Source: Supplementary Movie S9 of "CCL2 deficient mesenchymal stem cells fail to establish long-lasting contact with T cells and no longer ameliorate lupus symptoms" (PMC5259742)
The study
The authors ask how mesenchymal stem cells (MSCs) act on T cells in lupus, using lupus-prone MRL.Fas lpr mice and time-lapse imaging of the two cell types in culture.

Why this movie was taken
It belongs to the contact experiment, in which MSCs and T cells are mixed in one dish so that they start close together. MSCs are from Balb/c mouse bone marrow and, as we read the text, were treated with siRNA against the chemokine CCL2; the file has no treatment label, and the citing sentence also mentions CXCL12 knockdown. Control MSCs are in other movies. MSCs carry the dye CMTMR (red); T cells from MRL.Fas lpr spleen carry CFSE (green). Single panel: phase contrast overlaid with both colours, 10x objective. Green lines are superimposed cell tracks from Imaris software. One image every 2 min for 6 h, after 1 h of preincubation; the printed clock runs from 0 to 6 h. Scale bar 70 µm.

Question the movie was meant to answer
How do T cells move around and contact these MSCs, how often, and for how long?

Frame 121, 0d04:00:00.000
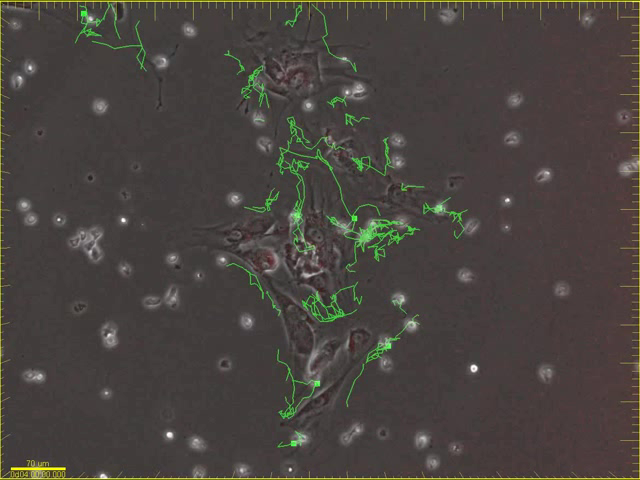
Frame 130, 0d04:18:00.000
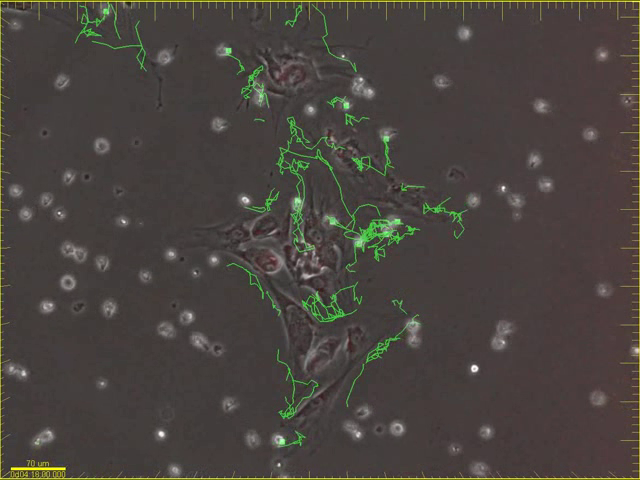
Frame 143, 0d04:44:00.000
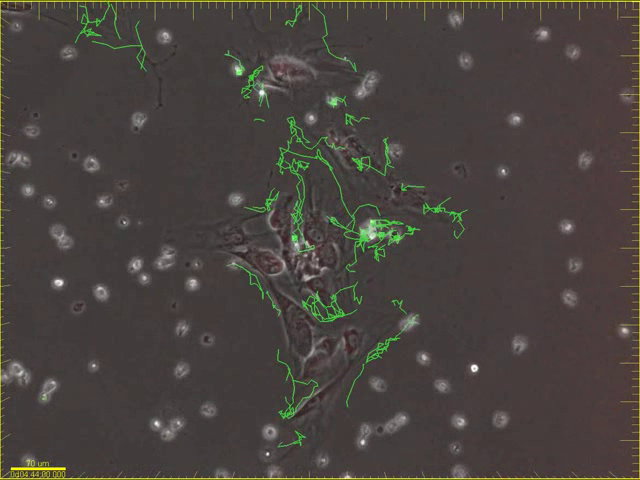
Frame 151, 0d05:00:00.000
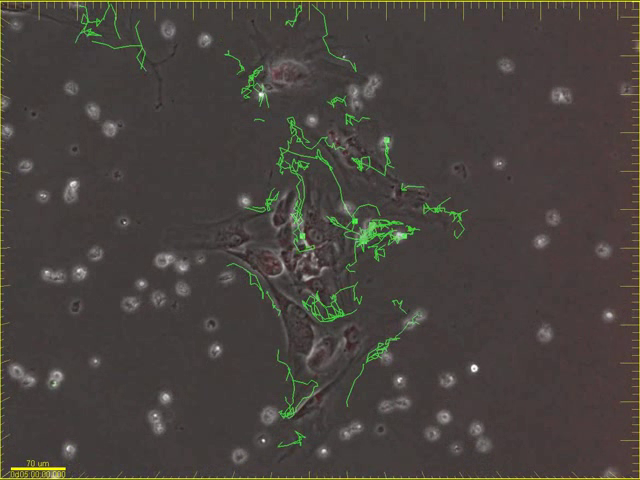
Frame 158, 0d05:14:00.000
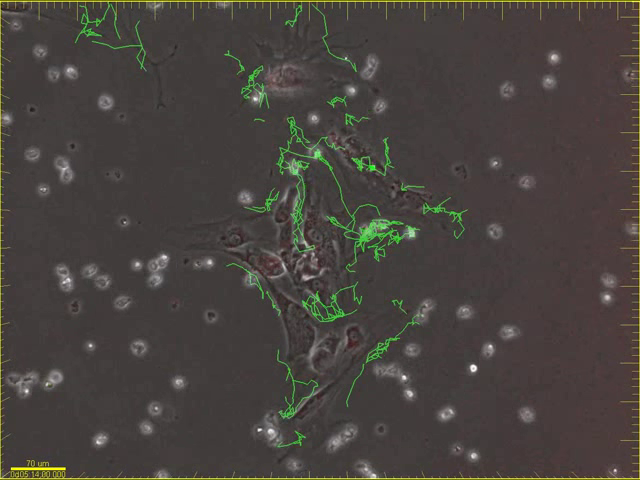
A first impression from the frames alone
Candidate T-cell division: a round, immobile cell turns bright, then becomes two-lobed in place. Seen: a smooth, round, ring-profiled T cell hardly moves from 4:16 to 4:36 (frames 129–139), is small and very bright at 4:44, looks two-lobed at nearly the same place at 4:48, and a close pair is there at 4:58–5:00. In the 4:44 frame the nearest other single T cell is about 50 µm away and is still separate at 4:48, so it does not supply the second lobe. Established: mitotic cells round up, become refractile, then split into adherent daughters over tens of minutes. My notes read this first as early death, then as transient rounding. Division fits the sequence at least as well and could contribute to the growing T-cell number. A single cell re-spreading with a constriction remains possible.

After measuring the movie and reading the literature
Lymphocytes divide during the contact movie
A round, still lymphocyte in this movie splits into two cells, and by eye about fourteen others do the same in six hours, so some of the cell pairs the movie shows are probably newborn sisters rather than cells that met.

What cannot be tested comes first: these movies carry no DNA dye and the green label fades, so division is read from shape and cell number. Within that limit the first reader's proposal holds.

The flagged lymphocyte leaves a small cluster, then sits as a smooth ring from frame 128 to 139, almost circular (axis ratio at most 1.06) and nearly still. At frame 140 it lengthens and a second lobe appears while the nearest other object is 53 µm away. At 143 it is briefly one compact bright body, which taken alone would argue against a steady split; it is two-lobed again by 145, two neck-linked bodies at 149-150, and a travelling pair that seems to part at 154 before leaving the field. Neither stated refutation is met. The lobes precede the bright frame, so the reader's order needs correcting.

One such cell could be two stacked cells toppling. A search with the ring's own profile gave 32 tracks outside the island; by eye 16 lead to splitting, representing 15 distinct cells. The other 16 do not, including some round cells, so a ring alone is not proof. I measured neighbour distance only for the flagged cell. The strongest support is S10, an enlargement of S9, where one round cell becomes two apposed bodies across a straight partition between frames 54 and 55.

Of three independent fields opened, two also show division: S7 with control MSCs (two clear events) and the migration movie S2, where the daughters part fully. S11 shows none clearly in 3 h. Division therefore does not require knockdown. S9 has more events than S7, but with one field each, unblinded scoring and a detector tuned to S9, no CCL2 effect can be claimed.

The paper's figure for this experiment, Fig. 6, plots velocity and contacts. Proliferation appears only as a bulk day-3 assay, and I found no mention of division in the movies. The nearest other paper I opened, PMC3880260, tracks B-lymphocyte divisions by time-lapse. Lymphocyte division is textbook, so the novelty is low.

Two inferences remain useful. Cells entering mitosis so soon after plating were probably already cycling, though the imaging Methods state no activation. Some pairs and pauses in these tracks probably reflect division rather than contact. Identity is open: the S10 divider shows no green beside bright green neighbours, so a non-T minority is possible. A DNA dye and blind counts in all movies per group would settle identity and any treatment effect.

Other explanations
1. A second cell crawling in: 1% for the flagged cell (nothing within 53 µm at frames 139-142). Not measured for the other 14.
2. Two stacked cells, a doublet standing on end that topples: 3%. Frame 143 could be a pair seen end-on, but that fits daughters too. Against it: 12 frames of a circular ring, and the S10 and S2 sequences.
3. Early death or shrinkage: 1%. The products move and stay motile.
4. One cell re-spreading with a constriction: 1%. Two bodies at frames 149-154.
5. Focus, splice or display artefact: under 1%. Fixed debris beside the cell is unchanged.
Separate question, whether MSC treatment causes the division: untested. Divisions occur with control MSCs (S7), which speaks against dependence on knockdown; a rate effect cannot be judged.

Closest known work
PMC3880260 (opened, passages only): time-lapse tracking of lymphocyte divisions, deaths and lineages, in B cells over 108 h. Same kind of event; differs in cell type, with no MSCs.
PMC5259742 (source, opened): the same culture; bulk proliferation and its suppression, no single-cell division reported in the passages read.
PMC8113513, PMC8100528, PMC6593543: abstract openings only; T-cell asymmetric division, T-cell motility on neural cells, and feline MSC cell-cycle analysis.
Left as new: only that divisions are visible in these particular movies, which matters for reading their pairs and tracks. Lymphocyte rounding and division is textbook knowledge.

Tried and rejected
- Blob counts: S9 outside the island 22 to 38, S7 108 to 95. Thresholding undercounts, and cells enter and leave, so neither supports nor excludes net growth.
- A second S7 template gave 200 tracks, mostly ordinary round cells; only the first 60 were shown. Not selective, so S7 may hide more events; no rate ratio claimed.
- CFSE halving: in S9 the fraction of green blobs falls from 0.36 to 0.03; unusable.
- S11 and S8 hits read as debris, bright labelled cells or collisions.
- Early death and transient rounding: rejected by the two later bodies.
- Not run: neighbour distance and daughter tracking for the other 14 events.

